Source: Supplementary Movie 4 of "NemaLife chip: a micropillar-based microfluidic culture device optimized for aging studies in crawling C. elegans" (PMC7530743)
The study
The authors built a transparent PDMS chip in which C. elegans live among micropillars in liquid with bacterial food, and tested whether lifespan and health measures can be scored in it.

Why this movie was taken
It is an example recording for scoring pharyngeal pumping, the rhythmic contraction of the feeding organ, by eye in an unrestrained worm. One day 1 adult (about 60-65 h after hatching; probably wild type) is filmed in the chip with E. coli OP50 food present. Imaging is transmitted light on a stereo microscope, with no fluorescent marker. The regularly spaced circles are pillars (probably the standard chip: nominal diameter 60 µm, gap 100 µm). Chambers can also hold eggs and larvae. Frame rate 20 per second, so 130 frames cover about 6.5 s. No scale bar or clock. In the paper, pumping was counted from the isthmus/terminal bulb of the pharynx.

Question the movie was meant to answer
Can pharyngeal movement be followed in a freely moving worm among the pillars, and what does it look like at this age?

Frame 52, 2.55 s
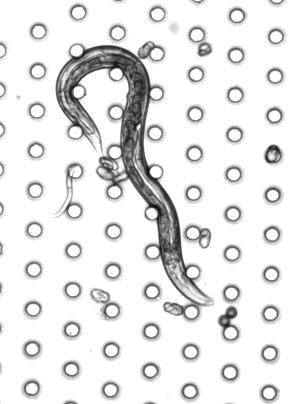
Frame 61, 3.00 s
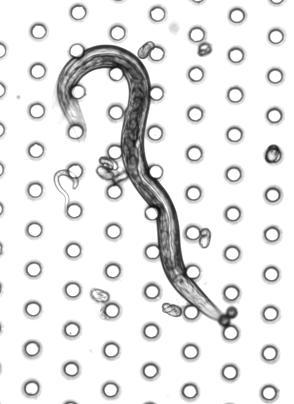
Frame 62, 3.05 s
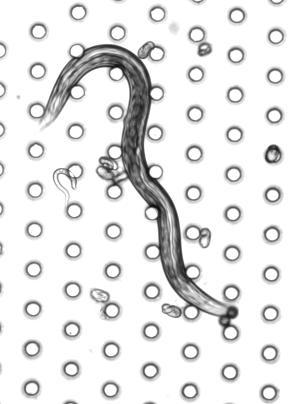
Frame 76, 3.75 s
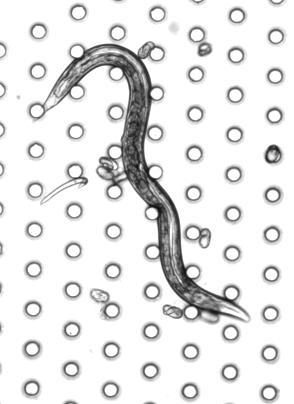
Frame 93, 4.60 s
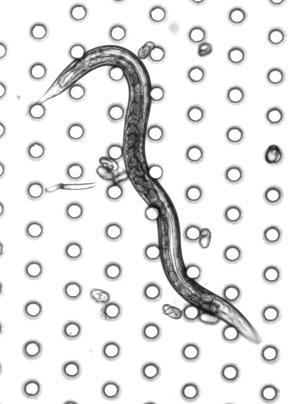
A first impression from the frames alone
The tail tip and the larva appear to pass over or under pillars, not only around them. Seen: the adult's thin tail shows as a line inside a pillar's outline at 1.70-2.00 s, across the next pillar at 2.90 s, across a third at about 4.05-4.40 s with the tip faintly visible beyond it at 4.60-4.75 s, and over another near 6.05 s. The larva's loop is drawn inside a pillar outline at 2.75 s. At 2.90 s the tail tip reaches well past the pillar's centre on its inner side, yet by 3.05 s the tail lies on the outer side, so it probably crossed the pillar region instead of being fully pulled clear. Inference: there may be a thin gap at the pillar's end, or a taper, that admits the tail tip and a larva. The notes treated pillars as impassable fixed supports. A tail tip wedged in such a gap would explain both its being caught and its abrupt release. An optical overlap without a true gap remains possible.

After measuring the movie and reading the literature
Worm tail and larva slip beneath chip pillars
In one movie, the thin tail and nose of one adult worm and one small larva overlap pillars and twice cross them, as expected because the paper says the pillars stop about 25 micrometres short of the chamber floor.

Limits first. This is one adult and one larva in one movie, depth is not resolved, and the one other movie sharp enough to test shows nothing: in the day-10 animal, 0 of 77 frames have a line inside the pillar beside the tail, which hardly moves. One of the four tail pillars named by the first reader fails my criterion.

The observation is otherwise right. The tail line lies inside one pillar for frames 1-44, then sweeps across it and ends on the other side. It crosses a second pillar in frames 57-60 and is on the outer side by frame 62. A third overlap lasts one frame (122). So 3 of 4 tail pillars pass and 2 of 4 show a full crossing. The larva's end overlaps one pillar in frames 51-60. I also found the adult's nose over two pillars, in frames 22-25 and 48-49, which the first reader missed; it withdraws rather than crossing.

Could this be optics? Of 11 other pillars touching or near dark material for long, 8 never darken inside. Three do, but as shading on the contact side rather than a moving line. Shading alone is therefore weak evidence. A line that moves with the tail, continues past the far rim and changes sides is strong evidence. The second pillar did not measurably move while it was crossed: it stayed within the jitter of untouched pillars.

The cause is in the paper. Pillars are about 75 µm tall in a chamber about 100 µm high, leaving about 25 µm above the floor by design. At the nominal pitch the larva is about 24 µm wide and the trunk far thicker, so thin parts should fit and the trunk should not. A sister device has about 20 µm clearance. That the parts pass under the pillar tip is inferred from this geometry, not seen.

The further idea, that a wedged tip explains capture and sudden release, is not supported. Before the single release, the trunk was pushing another pillar aside by up to 1.75 px, and that pillar returned to rest by frame 63. Trunk contact probably did the holding, and the gap let the thin tail through. This is inference from one event.

The paper does not describe tails or noses going under in the passages I read, and Figs 1, 2, 3, 6, 9 and 10 do not show it plainly. It is nevertheless what the design predicts: real, ordinary and essentially explained.

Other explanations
1. Optical overlap or refraction with no gap (about 3%). For: 3 of 11 contact pillars darken at the contact edge, and Movie 5 pillars show dark crescents beside the trunk. Against: 8 of 11 stay clear; the crossing lines move with the tail, continue past the far rim, and the tail changes sides at 2 pillars.
2. Pillar pushed aside instead of passed under (about 2% as sole cause). For: the paper says pillars can be moved, and (76,91.5) does move. Against: pillar (75.5,131) stays within 0.5 px on each axis in every frame f56-64, no more than isolated or untouched pillars vary (also 0.5 px), while the tail crosses it.
3. Wedged tip causes the hold (about 25%; cannot be settled). For: the tail overlaps (114.5,152) for 44 frames (2.2 s). Against: it slides across over f33-44 without a visible jump, and the release coincides with trunk-pillar recoil.
4. Frame blending or compression ghost (under 1%). Against: lines persist over several frames at changing angles; no duplicates.

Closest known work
Nearest: PMC7530743 (source, opened in passages): the same chip and gap, about 25 µm. Left as new: only the description that one adult's tail and nose enter that gap, which follows from the stated geometry. PMC9640571 (NemaFlex-S, opened in passages): about 80 µm pillars in a 100 µm chamber, about 20 µm clearance; strength measurement; under-passing not described in passages read. PMC8195402 (opened in passages): 36 µm pillars in a 45 µm channel, so about 9 µm difference; force assay. PMC2430527 (opened in passages): agar posts 110 µm high, open on top; no tip gap mentioned there. PMC6307913 (opened): searched words gave no clearance passage.

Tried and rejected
First pillar map was off-centre, discarded and redone. The 'tailA' entry in a check locked onto eggs and is void; the right pillar is 'bodyP3' (114.5,152). The single-darkest-pixel count was too noisy. Sparse displacement fits were replaced by frame-by-frame fits around the release, whose 0.5 px jitter also appears at untouched pillars. The contact measure counts eggs and debris as well as the worm, so the 11 controls are not all trunk contacts. My earlier statement that body-contact pillars never darken was wrong for 3 of 11 and is corrected.

